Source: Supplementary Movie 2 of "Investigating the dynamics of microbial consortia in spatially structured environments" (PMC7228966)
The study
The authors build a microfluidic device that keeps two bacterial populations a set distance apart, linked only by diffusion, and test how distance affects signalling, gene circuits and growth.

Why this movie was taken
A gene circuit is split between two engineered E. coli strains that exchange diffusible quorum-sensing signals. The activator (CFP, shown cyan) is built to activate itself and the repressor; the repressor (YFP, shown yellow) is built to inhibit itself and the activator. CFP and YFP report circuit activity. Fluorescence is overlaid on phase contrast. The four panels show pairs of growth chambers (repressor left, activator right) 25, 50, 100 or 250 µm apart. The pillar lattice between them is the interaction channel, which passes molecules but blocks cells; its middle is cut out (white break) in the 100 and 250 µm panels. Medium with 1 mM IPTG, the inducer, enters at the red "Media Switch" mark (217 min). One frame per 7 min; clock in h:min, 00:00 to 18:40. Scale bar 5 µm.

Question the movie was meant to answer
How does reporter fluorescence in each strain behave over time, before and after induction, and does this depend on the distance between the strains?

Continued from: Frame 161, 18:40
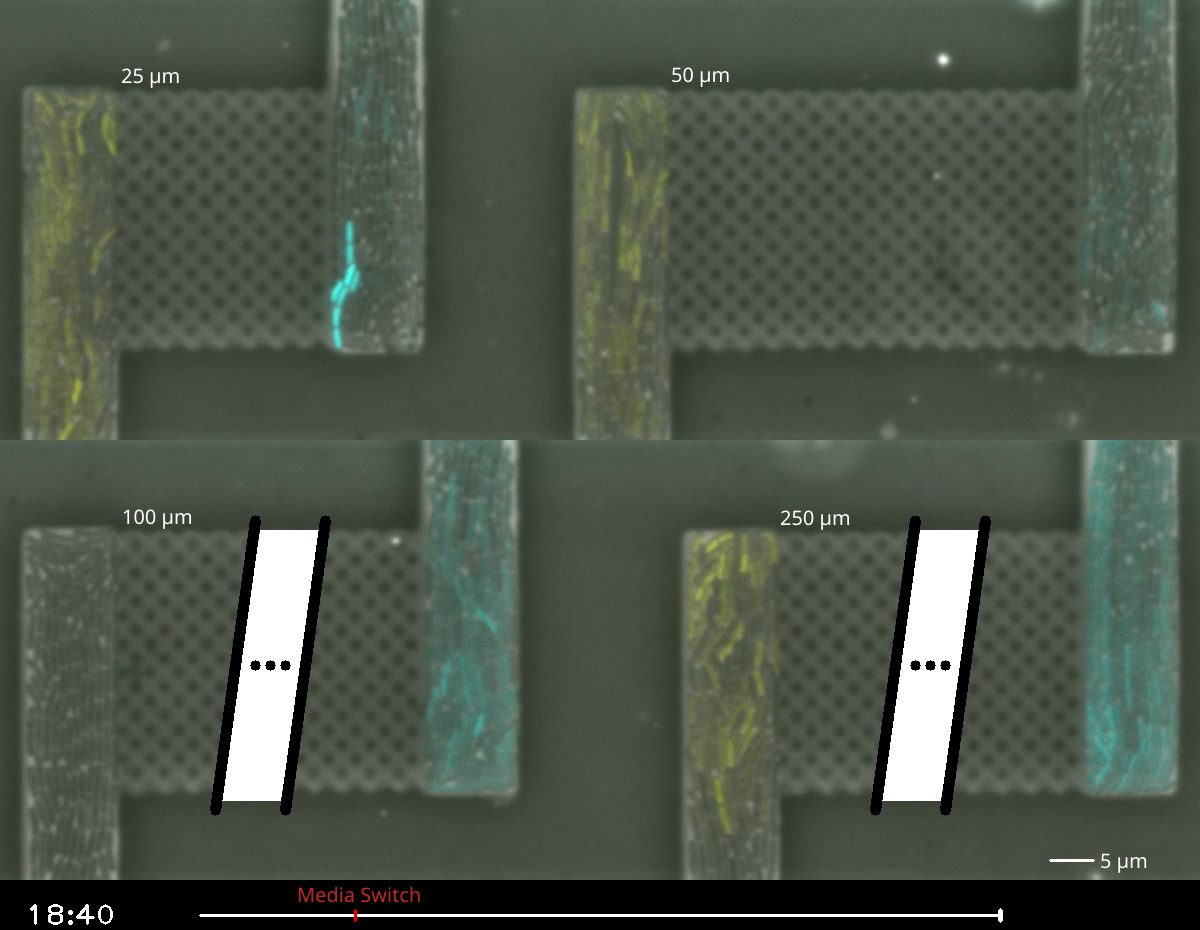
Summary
Two *E. coli* strains share a circuit through diffusible signals: activator output should drive both strains, and repressor output should shut both down. Until about 03:16, carry-over fluorescence faded while growing cells filled the chambers. Around the IPTG switch (217 min), CFP rose at 100 µm by 03:23, two frames before the mark, at 25 and 50 µm by 03:37–03:44, and at 250 µm by 03:51–03:58, with patchy YFP opposite. IPTG probably relieved LacI-type repression. Both reporters then fell and repeatedly returned, usually after 2–3 h, consistent with self-activation followed by repression, growth dilution and probably proteolysis (CFP halved in about 15 min in several fades). Joint second pulses began near 06:11 (50 µm), 06:25 (100 µm), 07:00 (250 µm) and 08:10 (25 µm). Later the strains often uncoupled: 25 and 50 µm repressors sometimes pulsed largely alone, 250 µm activators cycled about every 2 h beside dark repressors, and 100 µm activators stayed on from about 11:26 until after 17:02. Pulsing continued to 18:40, when 250 µm repressors relit.

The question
Partly answered. Both reporters were weak and fading before about 03:16, then pulsed repeatedly in both strains at every spacing (04:19, 07:14, 11:54, 18:40). So 250 µm did not abolish oscillation, and the order and period of pulses did not follow distance consistently. Distance may affect coordination: the 25 µm activators skipped or aborted pulses while YFP rose opposite (05:22–07:14, 10:09–10:44), and 250 µm repressors lacked new YFP through three CFP pulses (peaks near 12:08, 14:07 and 16:20), answering only stronger ones. However, 100 µm behaved irregularly too. YFP below the display cutoff is invisible, so dark repressors may not be fully off. One chamber pair per spacing, different filling times and no uninduced control cannot separate distance from chance, nor prove that IPTG was required.

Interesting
First, one 25 µm activator lineage along the channel wall stayed CFP-bright while growing (04:19 to about 06:40), then dimmed and merged into its neighbours by 08:17; another appeared late (17:44–18:40). Continued synthesis is fairly certain. Because the first lineage switched off, a temporary inherited state or plasmid dose is likelier than mutation. Following daughters longer, and measuring plasmid copy number, would help.

Second, each strain sometimes pulsed without a visible partner pulse: 50 µm repressors around 08:31, and 250 µm activators after 12:43. Each may contain its own oscillating feedback, with coupling only adjusting timing. I am moderately sure, since dim partner output could be missed. Growing each strain alone, with and without supplied signal, would test it.

Third, the 100 µm activators stayed on for over five hours, through YFP as strong as in earlier pulses, then collapsed by 18:05 after YFP rose to about twice its previous maximum. This could be a stable ON state that only enough repressor signal ends; confidence is low, from one event. Dosing ON activators with repressor signal should reveal a threshold.

